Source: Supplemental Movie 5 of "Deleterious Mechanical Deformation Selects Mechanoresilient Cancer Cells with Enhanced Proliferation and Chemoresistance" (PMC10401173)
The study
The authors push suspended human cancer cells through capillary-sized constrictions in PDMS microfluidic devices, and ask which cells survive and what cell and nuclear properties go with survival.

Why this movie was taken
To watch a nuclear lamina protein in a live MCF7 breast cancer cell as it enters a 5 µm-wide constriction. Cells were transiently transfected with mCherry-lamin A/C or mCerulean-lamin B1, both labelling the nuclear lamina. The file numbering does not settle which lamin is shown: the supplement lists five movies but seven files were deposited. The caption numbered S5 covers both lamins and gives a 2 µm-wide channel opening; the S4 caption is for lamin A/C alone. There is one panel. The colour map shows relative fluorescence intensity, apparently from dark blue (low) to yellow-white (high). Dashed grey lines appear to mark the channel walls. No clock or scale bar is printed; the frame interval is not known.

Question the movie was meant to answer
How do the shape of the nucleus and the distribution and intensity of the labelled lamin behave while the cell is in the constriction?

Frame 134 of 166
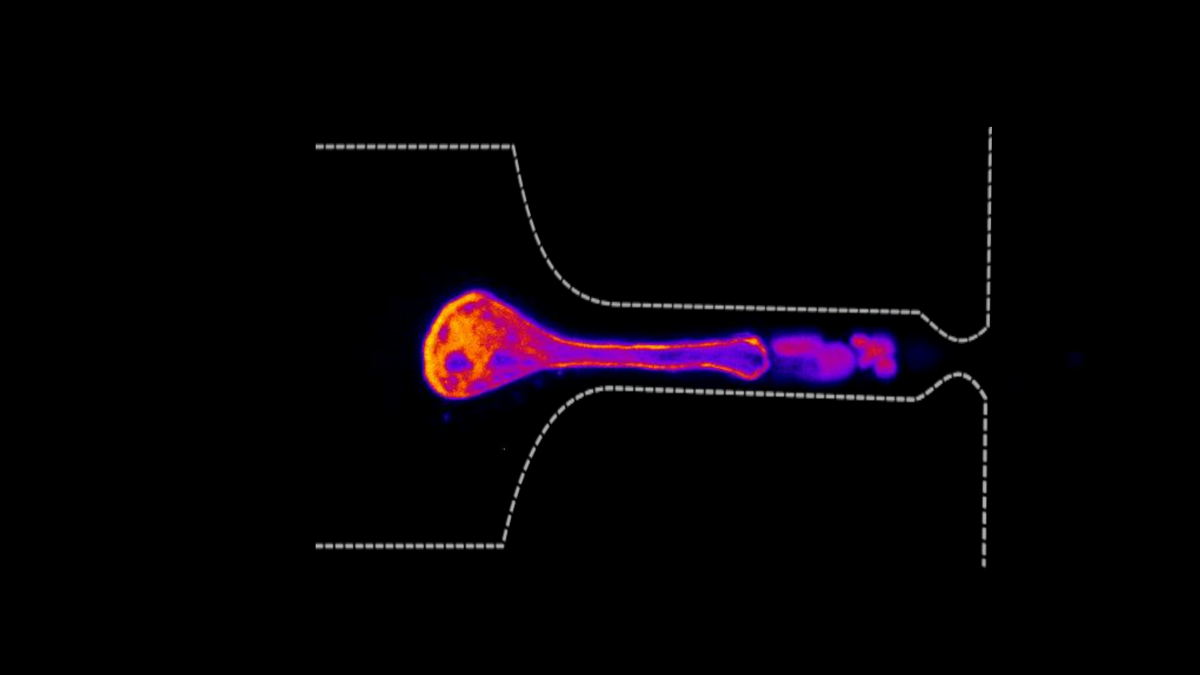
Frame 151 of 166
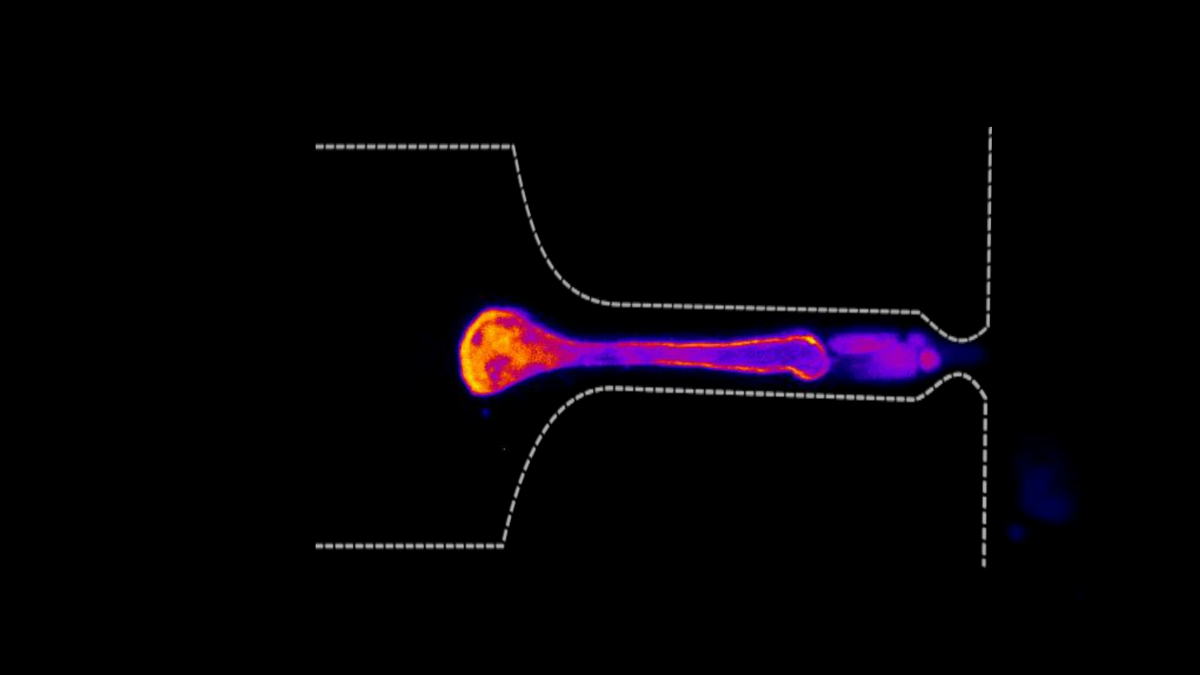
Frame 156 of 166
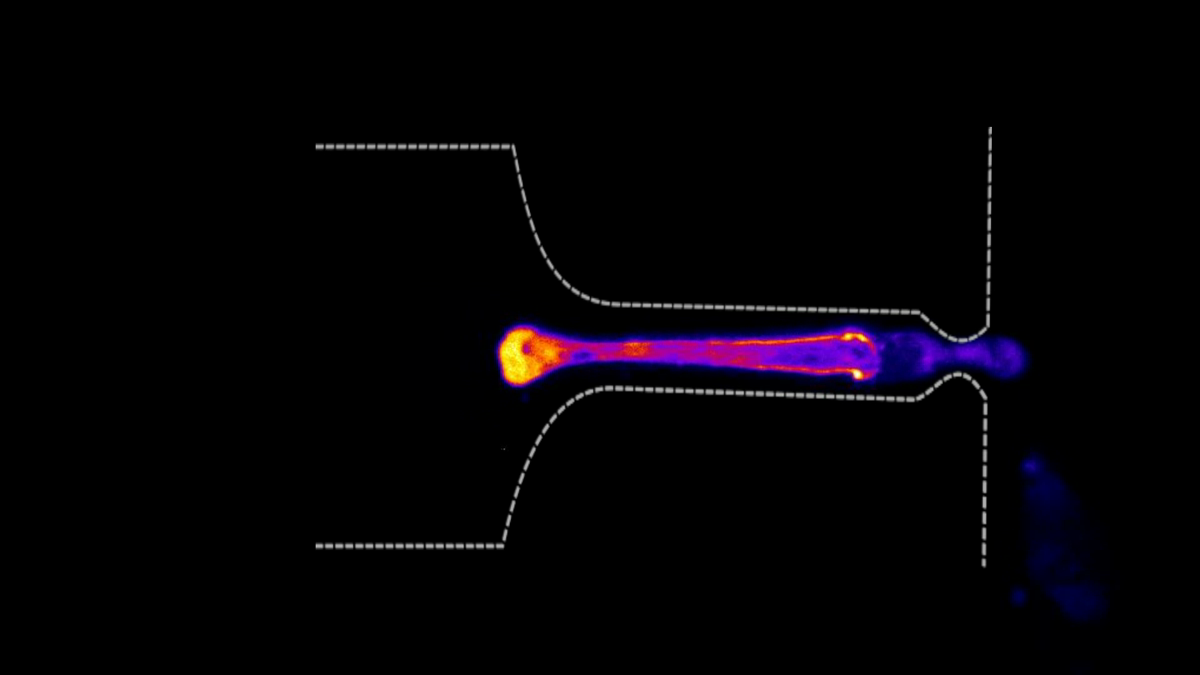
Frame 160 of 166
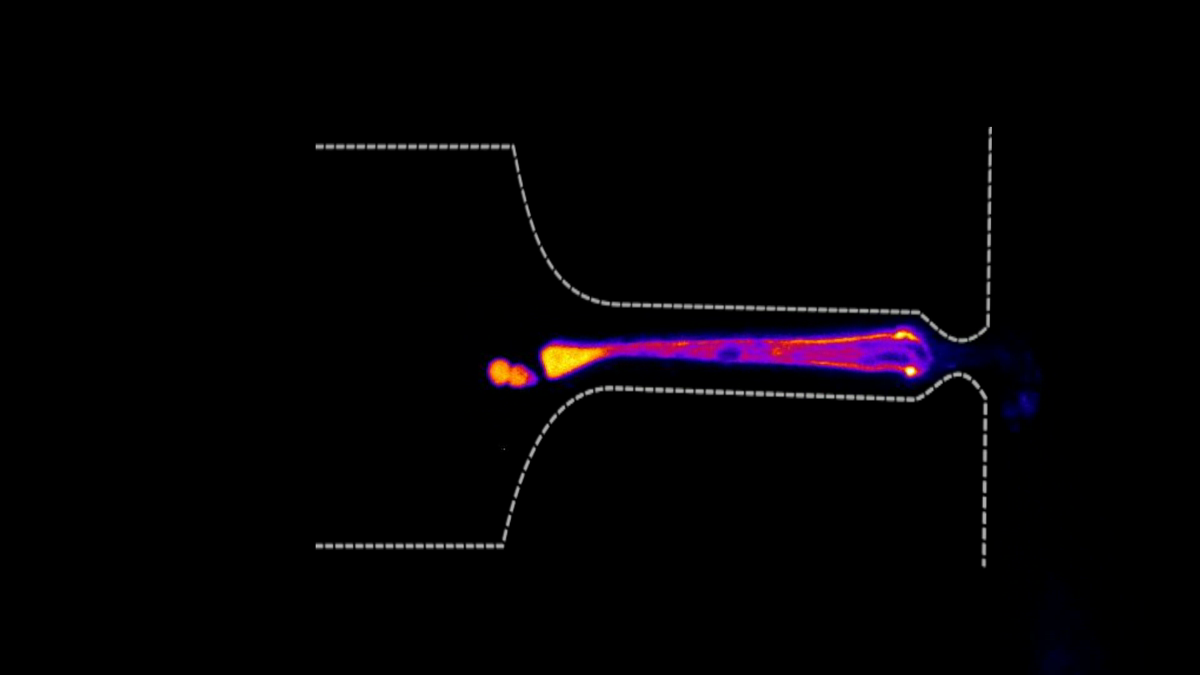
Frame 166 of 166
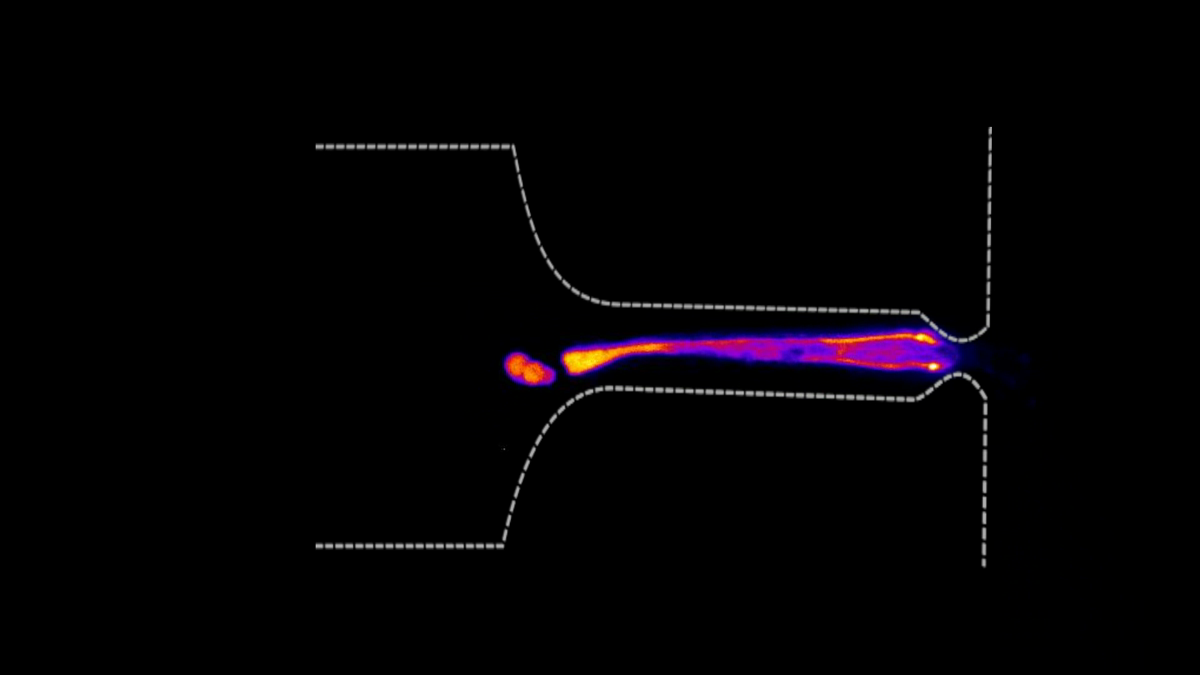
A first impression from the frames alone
The rear nuclear reservoir empties without a matching gain in the shaft: contents appear to go missing. Seen: between frames 151 and 160 the roughly 5 µm wide rear bulb collapses to a wedge of about 2 µm. Nuclear length rises only a few percent and the shaft and front do not visibly widen enough to compensate. From frame 1 to 166 the in-plane nuclear area falls by very roughly a third (my estimate from the contact sheets, scaled by an assumed 5 µm channel). Inference: if the nucleus is roughly axisymmetric, its volume falls several-fold. That would require water and soluble protein expulsion, leakage through an unseen rupture, or pinching off of part of the nucleus. The alternative is that the nucleus becomes a tall ribbon filling the unseen channel depth. Either outcome changes how nuclear compression should be read, and the notes track flow of contents but not this mass balance.

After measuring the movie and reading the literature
Squeezed nucleus shrinks in view, then leaks DNA
In one cancer cell pushed into a narrow channel, the visible area of the nucleus falls by about a third in nine frames without a matching gain elsewhere, and the authors' own figure of this cell marks a break in the nuclear shell with DNA leaking out at the front and lamin pieces left behind.

What cannot be tested comes first: this is one optical plane of one nucleus with a lamin label, so true volume, height and DNA content are not measured. Z-stacks, the channel height of this device and a leakage reporter are missing.

The first reader saw the bulb of nucleus outside the channel collapse while the part inside barely changed. That is real in 1 of 1 nucleus. Between frames 151 and 160 visible area falls 26-34% under 3 of 3 threshold rules. Maximum rear width drops from 5.1 to 2.2 µm, length rises 3%, the shaft narrows slightly and the front 5 µm keeps its area. Over the whole movie area falls 52-62%, and most of the fall in round-section volume comes before frame 151.

Where did it go? Partly out. Fig. S4e shows this very cell and marks a front lamina rupture with DNA leaking, and a rear site of segregated lamin. In the movie, lamin ahead of the nucleus is flushed away at 155-160, and rear beads are separate by frame 159. By eye the rear wedge in the figure is lamin-rich and nearly DNA-free, which suggests an emptied shell. When the rupture began is not known from four time points.

Partly, perhaps, into height, which is untested. The round-section volume at 151 would fit the frame-160 outline at about 4.2 µm height, so the reader's frames do not prove loss. Over the full movie conservation needs 13-16 µm by one outline but about 10-13 µm by another. The paper gives 10 µm for its deformation channels, not for this device.

Area falls inside the channel in 2 of 2 nuclei. In the second, the lamin B1 outline looks closed, loses 40% and recovers on exit, so a fall need not mean permanent loss. Its lamin A/C channel is less clear: no early fall at low threshold, and recovery depends on threshold.

Other measurements also count against a clean balance. An apparent refocus at 94-98 changes area by about 15% and signal by about 20%. Between 158 and 159 the beads gain more signal than the nucleus loses. Frame 1 is saturated.

The nearest outside paper opened reports a transient loss of up to 11% in migrating cells (PMC11338266). What is left as new is the area curve only. The several-fold volume fall is unproven, and the rupture and shedding offered as explanations are already marked in the supplement.

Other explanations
1. Height change only, no loss: about 10% for the whole movie, since leakage is marked in Fig. S4e. For 151-160 alone geometry does not exclude it.

2. Water and soluble protein leaving through an intact envelope: about 30% that it contributes, untested. For: steady shrinkage before frame 151, and reversible area in the second cell. Against as sole cause: a published transient loss is up to 11% (PMC11338266), though in migrating cells over hours.

3. Pinching off of the rear: real in 1 of 1 nucleus but minor; the beads hold 12.5 units against 43.7 lost by the nucleus, and some of that came from another plane.

4. Segmentation, focus or dimming as the full cause: under 5%. Area falls under 3 of 3 thresholds and mean intensity is steady (97.3 to 98.3, frames 151 to 160). Focus alone did shift area by about 15% at 94-98.

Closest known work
PMC10401173 (source, opened): same cell; rupture, DNA leak and rear lamin pieces are marked. Left over: only the area curve.

PMC11338266 (nearest outside paper opened, a check, selected passages): MDA-MB-231 nuclei in hydrogel channels show a transient 3D volume decrease of up to 11%. Same: nuclei lose volume in confinement. Differs: active migration over hours, z-stacks, much smaller loss. Left as new: only an unproven larger volume loss in a forced, rupturing nucleus.

Abstracts only, not opened: PMC12583611 (nuclear rupture and chromatin leakage in confined migration); PMC11574006 (front and rear chromatin deform differently in constrictions).

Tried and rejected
Matplotlib colour maps did not fit; ImageJ 'Fire' fitted best, approximately. Fixed threshold 90 was dropped because the dim shaft breaks up; it and threshold 70 give fragmented areas. Summed signal as a conserved quantity was rejected because of saturation, fading and the refocus at 94-98. s007 was too dim for firm areas: thresholds disagree at frames 40-50 and 96. A check returned one picture and no numbers; the measurement was rerun as a check with a changed contour closing. Searches for older micropipette work on nuclear volume loss did not return it, so none is cited.

